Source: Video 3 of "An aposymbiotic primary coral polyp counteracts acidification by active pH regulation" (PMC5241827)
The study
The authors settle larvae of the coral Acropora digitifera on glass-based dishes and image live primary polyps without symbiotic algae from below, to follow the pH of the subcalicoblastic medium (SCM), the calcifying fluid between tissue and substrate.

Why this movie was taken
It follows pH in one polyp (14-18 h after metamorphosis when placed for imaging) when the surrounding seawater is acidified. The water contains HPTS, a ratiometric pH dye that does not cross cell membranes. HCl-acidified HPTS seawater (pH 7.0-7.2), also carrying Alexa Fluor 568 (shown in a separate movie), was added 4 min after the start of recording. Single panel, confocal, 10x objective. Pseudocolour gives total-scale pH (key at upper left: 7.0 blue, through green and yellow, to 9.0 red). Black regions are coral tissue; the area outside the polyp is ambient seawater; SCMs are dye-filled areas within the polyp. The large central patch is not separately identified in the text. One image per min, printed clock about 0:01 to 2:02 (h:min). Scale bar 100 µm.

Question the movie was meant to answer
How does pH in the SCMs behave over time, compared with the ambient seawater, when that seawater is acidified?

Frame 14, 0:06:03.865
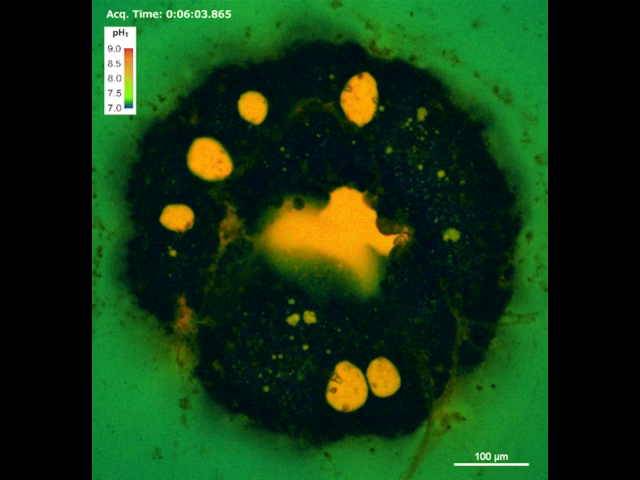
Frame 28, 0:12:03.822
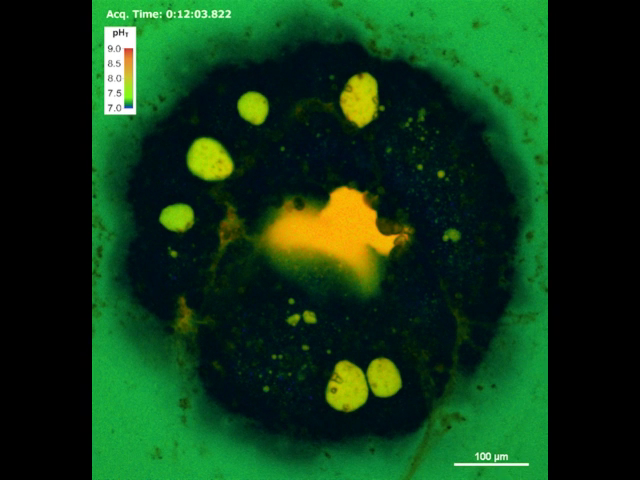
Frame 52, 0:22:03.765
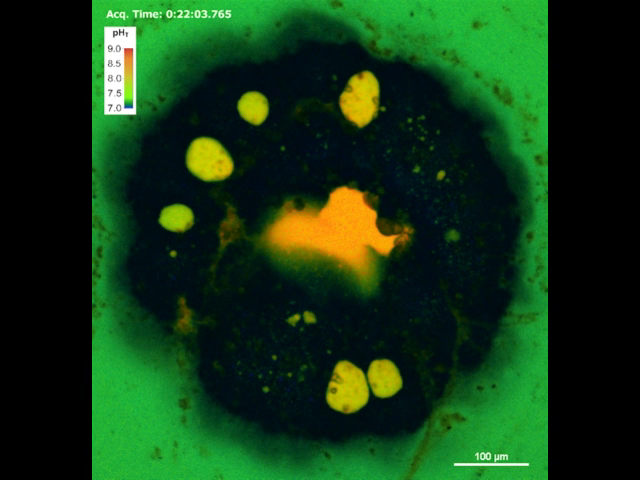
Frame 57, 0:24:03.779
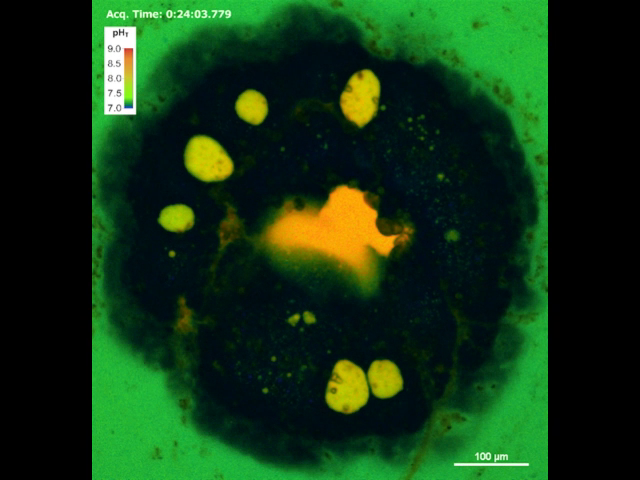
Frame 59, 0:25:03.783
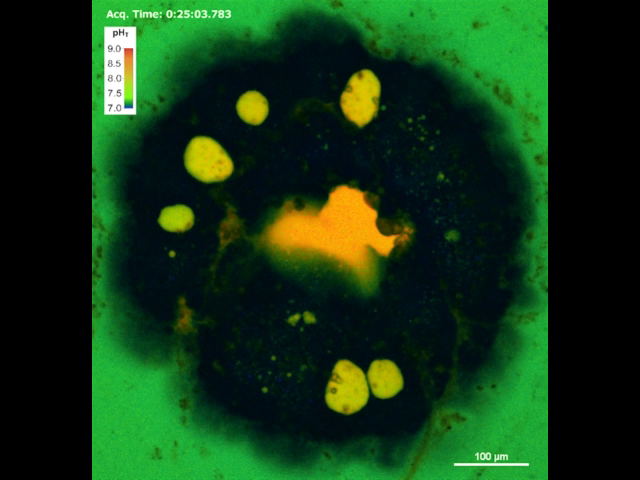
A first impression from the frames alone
The central patch stays near pH 8.4 although bath tracer enters it. Seen: the patch dips only about 0.1 after acidification, returns to about 8.4-8.45 by 22 min and stays there, while every marginal pocket drops by roughly 0.4-0.7. According to the notes, the companion recording shows tracer filling the patch with only a few minutes' delay. Inference: a freely exchanging compartment should acidify, so the patch probably has a high export-to-leak ratio, a high buffering capacity, or receives dye through a pathway that already corrects pH. Its diffuse side suggests a deep fluid body, possibly gastric cavity. If it is gastric, an alkaline internal reservoir could lie next to the calcifying tissue. HPTS becomes less sensitive well above its pKa, so a real dip may be understated.

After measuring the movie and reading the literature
Central fluid pool resists acid better than edges
In one young coral polyp put into acidified seawater, the one large fluid pool under its centre lost about 0.3 pH units and recovered within minutes, while the six edge pools measured fell much further, although a seawater tracer dye entered all seven; the paper already plots these curves for four of the pools.

One polyp, one central pool, and six marginal pools are the whole basis of this report. The only other acid challenge, Movie 4, does not repeat the result: its faint central patch acidified and recovered, though tissue background contaminates it. No z-stack of the patch or transport block exists here, so identity and mechanism are untested.

The observation itself is sound. On the movie's colour scale the central pool fell 0.12 after acid came, from 8.42 to 8.30, and was back at 8.45 by about 20 min; the six marginal pools fell 0.45-0.73. The centre stayed above every marginal pool in 274 of 274 later frames, with one oscillating pool coming within 0.05 in four. The colour display compresses pH. The paper's graph gives about 0.3 for the centre against 0.85-1.1 for three pools, so the first reader's sizes are low. The centre also drifted before acid by more than half of its later dip, and an unacidified SCM in the supplement wanders by 0.3. The contrast with the margins is the firm part; the small dip is not.

Tracer did enter the centre, 2-3 min late and at a similar rate. It came from the edge inward. Half of the pH fall preceded half of the tracer fill in 7 of 7 pools, and in the centre preceded visible tracer. Hidden tracer under the display's black cut-off and active resistance by the pools could both add to this lead, so it is only a hint that acid and a 10 kDa dye travel differently.

The likeliest reading is a large calcifying-fluid pool whose proton removal keeps up with leak, helped by its volume. Size alone predicts about twice the dip seen, but from a weak trend in six pools, so it stays open as a contributor. A gastric cavity is less likely: coelenteron fluid of low-symbiont Stylophora lies below seawater pH, and this patch started at the same pH as the other pools. Dye saturation is unlikely, because calibration points reach about pH 8.9 and an equally bright pool changed colour freely.

The source paper marks the patch as ROI 4 and plots its pH and tracer; its text calls changes in ROI 3-5 too small to evaluate. The finding is therefore already in print as a curve. What is left is a comment: in this polyp, dye entry did not predict loss of pH. More polyps, with z-stacks and pools matched for size, would be needed to make it a result.

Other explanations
1. Size alone. For: among 6 marginal pools the dip tends to fall with area (Spearman -0.66, P = 0.16); with the centre included -0.79, P = 0.04. Extrapolation gives 0.30 for the centre against 0.12-0.14 seen, a weak fit that cannot exclude size. Against: tracer rate is not slower, and size alone does not explain the two-hour plateau. As whole cause 0.2; contributor likely.
2. Distance from the edge. For: tracer arrives edge first (t10 6.0 min at 25 px, 7.7 at about 50 px, 9.9 at 111-158 px). Against: a lag cannot explain the lasting difference; 2 small spots at 111-126 px with the centre's t10 shift hue from 58-62 to 73-80 degrees, though dim and mixed with tissue. A third spot at 113 px, the centre's own tip, shifts little (40 to 51). 0.1.
3. Gastric cavity. For: blurred lower side, thick body, central position. Against: tracer shows edge-inward arrival and no mouth-first signal; area shows no pulse at 4 of 4 margin-spreading episodes, though thresholded area fell from 7462 to about 5800 px, partly a brightness effect; Stylophora coelenteron in low-symbiont tissue is about 0.4 below seawater, a different species and age. 0.15.
4. HPTS saturation. S1 polynomial slope is 1.84 pH per ratio unit at pH 8.5 and 0.83 at 7.75, so noise is larger, but ratios 3.55 and 2.97 are distinct, measured calibration points reach about pH 8.9, and pools matched before acid. Below 0.05.
5. Autofluorescence or bound dye: some strands read orange, but the centre is bright and fills with tracer. Below 0.05.
6. Scattered bath light: centre tracer is 0-1 with bath about 200; cut-off limits this test. Below 0.05.

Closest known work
Nearest: PMC5241827 (source, opened): the same polyp and curves; only the remark on the contrast and the pool-by-pool count (1 centre against 6 margins) are added here.
PMC6379376 (opened, passages): S. pistillata keeps calcifying-medium pH under acidification while P. damicornis and A. hyacinthus fall, more in darkness. Same: resistant and sensitive pools; differs: between species after one week, not within a polyp.
PMC10904758 (opened, passages): Stylophora coelenteron about 7.67 in low-symbiont tissue; effects of acidification on it called unknown.
PMC4821998 (opened, passages): sharp pH rise from gastric cavity to calcifying fluid; no acid challenge.
PMC5627507 (opened, passages): same group's calcein-filled SCM pockets; no passage on a central pool found.
PMC3103511 (title and opening only): SCM pH raised in S. pistillata.

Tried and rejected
Rejected: display saturation (pool P2 equally bright, hue 34 to 70 degrees), HPTS insensitivity (S1), slower tracer exchange beyond the 2-3 min lag, mouth-first filling.
Weakened on re-check: 'acid runs ahead of tracer' is now kept only as timing, because the tracer display has a black cut-off and pools resist late pH fall.
Unclear: link of central pH to margin spreading; only judged on the plot, with 0.05 pH steps.
Colour-bar search in Movie 4 failed twice, then worked; Movie 4 values are left as hue.

